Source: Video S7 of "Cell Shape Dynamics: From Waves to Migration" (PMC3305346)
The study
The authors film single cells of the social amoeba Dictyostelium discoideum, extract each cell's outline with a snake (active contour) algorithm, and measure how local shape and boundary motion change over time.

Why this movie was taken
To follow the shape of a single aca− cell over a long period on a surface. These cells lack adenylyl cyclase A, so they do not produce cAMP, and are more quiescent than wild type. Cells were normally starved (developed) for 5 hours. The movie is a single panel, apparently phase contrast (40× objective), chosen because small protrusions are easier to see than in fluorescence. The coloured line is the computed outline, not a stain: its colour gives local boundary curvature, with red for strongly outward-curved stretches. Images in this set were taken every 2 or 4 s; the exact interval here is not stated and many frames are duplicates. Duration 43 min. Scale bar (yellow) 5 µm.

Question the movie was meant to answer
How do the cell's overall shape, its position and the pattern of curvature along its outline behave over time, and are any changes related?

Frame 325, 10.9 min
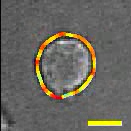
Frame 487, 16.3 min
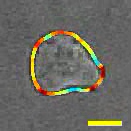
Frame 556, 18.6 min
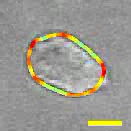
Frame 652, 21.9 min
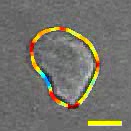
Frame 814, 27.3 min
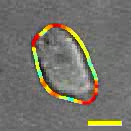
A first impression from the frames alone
Rearward-moving curvature appears only after the quiescent cell elongates and protrudes, as though one switch turned on shape, wave and travel together. Frames: until about 8 min the outline is nearly circular with scattered, brief convex spots, and the recording's edge shows under 1 µm of drift. Lobes follow at 9 to 16 min. By 22 to 28 min strong convexity sits at the poles, and convex and concave bands shift along both flanks away from the leading pole (about 0.7 to 1.2 µm per 12 s, from the notes). Knowledge: protrusions that adhere to a surface stay fixed to it while a crawling cell passes. Inference: elongation, ordered curvature motion and translocation may be one coupled transition rather than three independent ones. The order within it is not settled, because the view is centred on the cell.

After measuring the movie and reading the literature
Moving shape bumps start after cell polarizes
A resting round amoeba first spreads and pushes out one lobe that stays put, and clear bumps running backward along its sides appear only some minutes later, when a new front forms; the paper already reports that such bumps appear only after polarization.

What could not be tested comes first: the view follows the cell, so after 15.5 min neither bands nor cell can be placed in laboratory coordinates, and the cause of the bands cannot be settled from this movie. What came out against the reader: in this cell shape, bands and travel do not start as one. The main finding, bands after polarization, is already the paper's.

For ten minutes the cell is almost a perfect circle. At about 10.5 min area and non-circularity leave baseline together, as the cell spreads and pushes out one lobe. The lobe stays at one place on the outline until about 15 min while aspect ratio climbs to about 1.65. Centred on it, rearward motion stays within the round-phase range to 12.5 min. A new lobe forms near 15.5 min and bands clearly leave it. After 15.5 min, 8 of 9 separate windows exceed every round-phase window.

The start is not sharp. Elsewhere on the outline the signal already passes the round maximum at 10.5 and 13.5 min, and some settings give fairly high values in the round phase. Weak early waves are not excluded.

In S8, the second polarizing cell, 9 of 9 late windows exceed the round ones, but bands follow shape within about 0.5-2 min. So 'bands mainly after polarization' holds in 2 of 2 cells, and the longer static-lobe stage in 1 of 2. The wild-type migrating cell has bands throughout.

Coupling after waking is loose: band strength and elongation are uncorrelated in both cells, with few windows. Travel has no visible step: the image edge hints at half a micrometre of creep before the shape change, with stage drift not excluded, and the published speed rises gradually.

The likeliest account is repeated protrusion at a lasting front, with side bumps left behind as the cell passes. The source links wave starts to protrusions and shows fixed side peaks in an adherent cell, and a 2008 study read front-to-rear branches this way. Adhesion is not the whole story, since the source shows waves in unattached cells.

Figure 4 plots this very cell's shape, speed and curvature together, and the text says curvature peaks appear only after polarization. What remains is a static first lobe in one cell, visible there without comment.

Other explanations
1. One switch for shape, bands and travel (about 0.2). FOR: S8, 1 of 2 cells: shape onset 14.4 min, lobe-centred index below null at 15.0 and clear at 16.5 min, a lag of about 0.5-2 min, within window width; the source says polarization and migration coincide with the change of protrusions. AGAINST: S7 timing and gradual speed. Travel was not tested in S8.
2. Two steps, static lobe then waves, as a general rule (about 0.08). FOR: 1 of 2 cells. AGAINST: S8; above-null motion elsewhere on the S7 outline at 13.5 min.
3. Bands present but too faint while round (about 0.15). FOR: temporal curvature SD is 0.04 when round against 0.06-0.1 later, and isolated round windows reach 0.54-0.55. AGAINST: similar contrast (0.06-0.066) without lobe-centred bands at 11.5-12.5 min but with bands at 24.5 min. Not excluded.
4. Tracking artefact for the late bands (below 0.05): whole-outline rotation cancels in the mirrored index, and the authors' own kymographs show them. For the 13.5-15 min signal an artefact of lobe loss and point shifting is plausible and untested.
5. A passing neighbour at 8-12 min triggered waking: 1 event, untested.

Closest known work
Nearest: PMC3305346 (source; opened): same cell, same three measures, same conclusion. Left as new: only the unremarked static-lobe interval, in 1 of 2 cells.
PMC2581918 (passages opened): spontaneously migrating Dictyostelium switch between elongation, rotation and oscillation patterns; branches running from leading edge to rear are read as lamellipodia fixed to the substrate while the body moves on. Same mechanism; differs in cells that already migrate, not waking aca- cells.
PMC13686543 (passages opened): re-analysis of amoeboid/fan-shape transitions, with curvature kymographs sensitive to segmentation; a different transition.
PMC6432713, PMC6799977, PMC6413885: search summaries only, not opened; symmetry breaking by Ras, migration-mode model, cortical waves and protrusions.

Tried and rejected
A local shear band detector with 2 min windows separated phases poorly: moving fraction 0-0.2 in round S7, up to 0.35 in round S8, 0-0.7 later in S7; replaced by the mirrored index. Lags of 12, 24, 36 s and detrending of 90, 180, 300 s or none: the first-lobe index is -0.23 to 0.10 at 12.5 min and negative at 14.5 min, except 0.39 at 12.5 min without detrending; the late signal holds, but round-phase maxima reach 0.54-0.55 in some settings. Shorter 1.5 min windows, to sharpen timing, raise the round maximum to 0.52 (S7) and 0.72 (S8) and do not give a sharp start. Correlation of aspect ratio with band index in the late phase: none in S7, S8 or S1. Outline area before 4 min varies together with image brightness, not read as biology. Edge detection after 37 min is invalid as the background darkens.

